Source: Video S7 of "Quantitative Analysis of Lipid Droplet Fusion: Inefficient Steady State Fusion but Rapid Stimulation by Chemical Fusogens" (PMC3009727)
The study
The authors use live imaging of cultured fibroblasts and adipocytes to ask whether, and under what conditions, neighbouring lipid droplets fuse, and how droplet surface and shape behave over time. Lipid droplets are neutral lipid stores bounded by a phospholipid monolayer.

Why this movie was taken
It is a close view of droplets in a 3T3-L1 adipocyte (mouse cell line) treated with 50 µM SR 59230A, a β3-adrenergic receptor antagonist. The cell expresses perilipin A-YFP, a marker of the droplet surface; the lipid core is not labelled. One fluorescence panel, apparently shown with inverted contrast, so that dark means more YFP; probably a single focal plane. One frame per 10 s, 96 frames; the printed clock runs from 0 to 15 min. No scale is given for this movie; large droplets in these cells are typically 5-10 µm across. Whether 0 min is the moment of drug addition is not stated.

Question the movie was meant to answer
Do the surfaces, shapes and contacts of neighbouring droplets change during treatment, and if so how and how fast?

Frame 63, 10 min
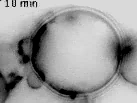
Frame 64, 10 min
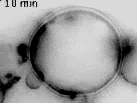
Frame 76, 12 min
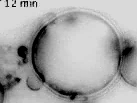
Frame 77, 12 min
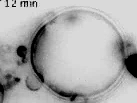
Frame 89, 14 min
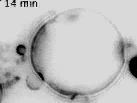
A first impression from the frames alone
A neighbour appears to empty through a pointed contact and then detach as a sealed coat remnant. Frames show: between 76 and 77 the pale, thin-rimmed neighbour is replaced by a saturated mass tapering to a point on the large droplet, which enlarges mainly on that side. In the following frames the point is lost, the mass rounds off and a gap opens. Inference: a narrow lipid connection opened, carried most of the core and was then severed, a kiss-and-empty event rather than full coalescence. Separation after fusion is unexpected because surface tension normally widens a liquid neck; a jammed coat could hold it narrow.

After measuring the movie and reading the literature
Fat droplet vanishes, leaving a dense separate ball
In one event in one cell, a fat droplet pressed against a larger one vanished between two frames, the larger one grew by roughly the lost volume, and a small, densely coated ball was left that touched at a point and then stood apart; whether that ball is what remained of the lost droplet is not settled, because most of it lies outside the picture.

Lipid droplets are oil balls in a thin coated skin. In this adipocyte, given a drug at a dose that makes droplets fuse, a pale neighbour presses on the right of a very large droplet. The tests that would settle its fate (core-lipid label, z-stack, uncropped field, faster imaging) cannot be run here, and this is one event in one cell.

Between frames 76 and 77 the neighbour disappears and a smaller, saturated, coat-dense ball stands near its old centre, touching the large droplet at a point. The step is abrupt (14.2 grey levels against about 4) and not drift: left-hand objects move at most 0.3 px.

The large droplet steps outward in the same frame and stays there. Its fitted radius rises from 44.5 to 45.8 px, or 43.9 to 45.8 px from contact-free arcs. The step is largest on the donor side but present in every sector, more than simple release from flattening should give. The gain equals a sphere of about 20-23 px radius; the neighbour measured 19-21.5 px. Lipid transfer is therefore likely, though the full fusion at 42-43, used as control, balanced only to about 13 percent of total volume, as large as the gain itself.

The rest is weaker. A lighter gap appears by frame 78 along one of five rays and the ball draws back about 3 px by frame 96, partly because bleaching shrinks a saturated outline. The published figure of this field at 51 min still shows a separate black mass at the right edge, not provably the same one. No neck was seen to open or sever. The volume budget favours delivery of the whole donor, which speaks against much lipid left in the ball; yet the ball is too large for packed coat alone. More than half of donor and ball lies off frame, so another droplet, or the cap of another fusion, is not excluded.

The paper uses this movie only for the fusion at frames 42-43. It describes dense perilipin bodies at fusion sites and suggests flaps of excess membrane; detachment is not mentioned. Its figure labels frames 42, 43, 44 as 0, 30, 60 s where the clock gives 10 s, so speed is uncertain threefold. CIDE-protein transfer moves lipid the same way, far more slowly, and in the CIDEA study until the donor is absorbed. A limited search found no detached coat-rich remnant.

Four other movies gave no clear repeat. Two similar replacements in this movie could not be tied to a growing recipient. Verdict: observation confirmed; lipid transfer likely; severing and the jammed-coat cause untested.

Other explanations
1) Full fusion with the excess coat left as the dense fusion-site body the paper describes (Fig. 4D), lying beside the droplet. For: volume gain equals the whole donor; the authors' excess-membrane idea. Against: body rather large, and it separates. 0.35. 2) The neighbour fused wholly with the large droplet and a different, densely coated droplet moved into the space. For: right side is cropped; a pale interior is hinted at frame 96. Against: near the donor's centre, and present within one frame. 0.2. 3) The neighbour fused with an off-frame droplet; the mass is that product's cap, and the large droplet relaxed when pressure was released. For: right-hand events at 36-39 and left event 44->45 look like this; largest outward step is on the released side. Against: all sectors moved out, including top, left and bottom; relaxation of a droplet elongated in z could mimic this and was not testable. 0.2. 4) Focus change or splice. Against: other objects shift at most 0.3 px, plateaus flat on both sides. 0.03. Separately, the gap could still be bridged out of plane.

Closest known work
Nearest: PMC3009727 (opened), same experiment: dense perilipin bodies at fusion sites, conserved volume, lost surface. Left as new: only that in one event the dense body stands apart from the large droplet. PMC4755750 (opened, passages): CIDEA-driven transfer, donor shrinks progressively until completely absorbed; same direction of lipid flow, but slow and no remnant described. PMC9989828 (opened, passages): Cidec interfaces, directional transfer at about 1-18 um3/h with separate monolayers; far slower than here (roughly 170 um3 in one frame, my estimate with the Fig. 4A bar). PMC5407891, PMC12692553, PMC5474033 (abstract openings only, not opened): fusion imaging, monolayer fusion barrier, and protein-film emulsion droplets held non-spherical; leads, not tests.

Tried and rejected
Drift and focus change (rejected by registration). YFP conservation (not usable: saturation and fading). Volume budget to tell full from partial emptying (too imprecise, and if anything against residual lipid; control off by about 13 percent). Growth of the large droplet at the similar left event 63->64 (44.04 to 44.53 px, sd about 0.4, inconclusive; a donor that small would change the radius by far less than the error). Gap profile at rays above 11 degrees failed because it picked the mass itself; the 8-degree ray likewise shows no clean gap. Contour fit at frame 77 failed because mass and rim were joined. Looking for detached remnants in S8, S6 and sampled frames of S3/S4: none clear.

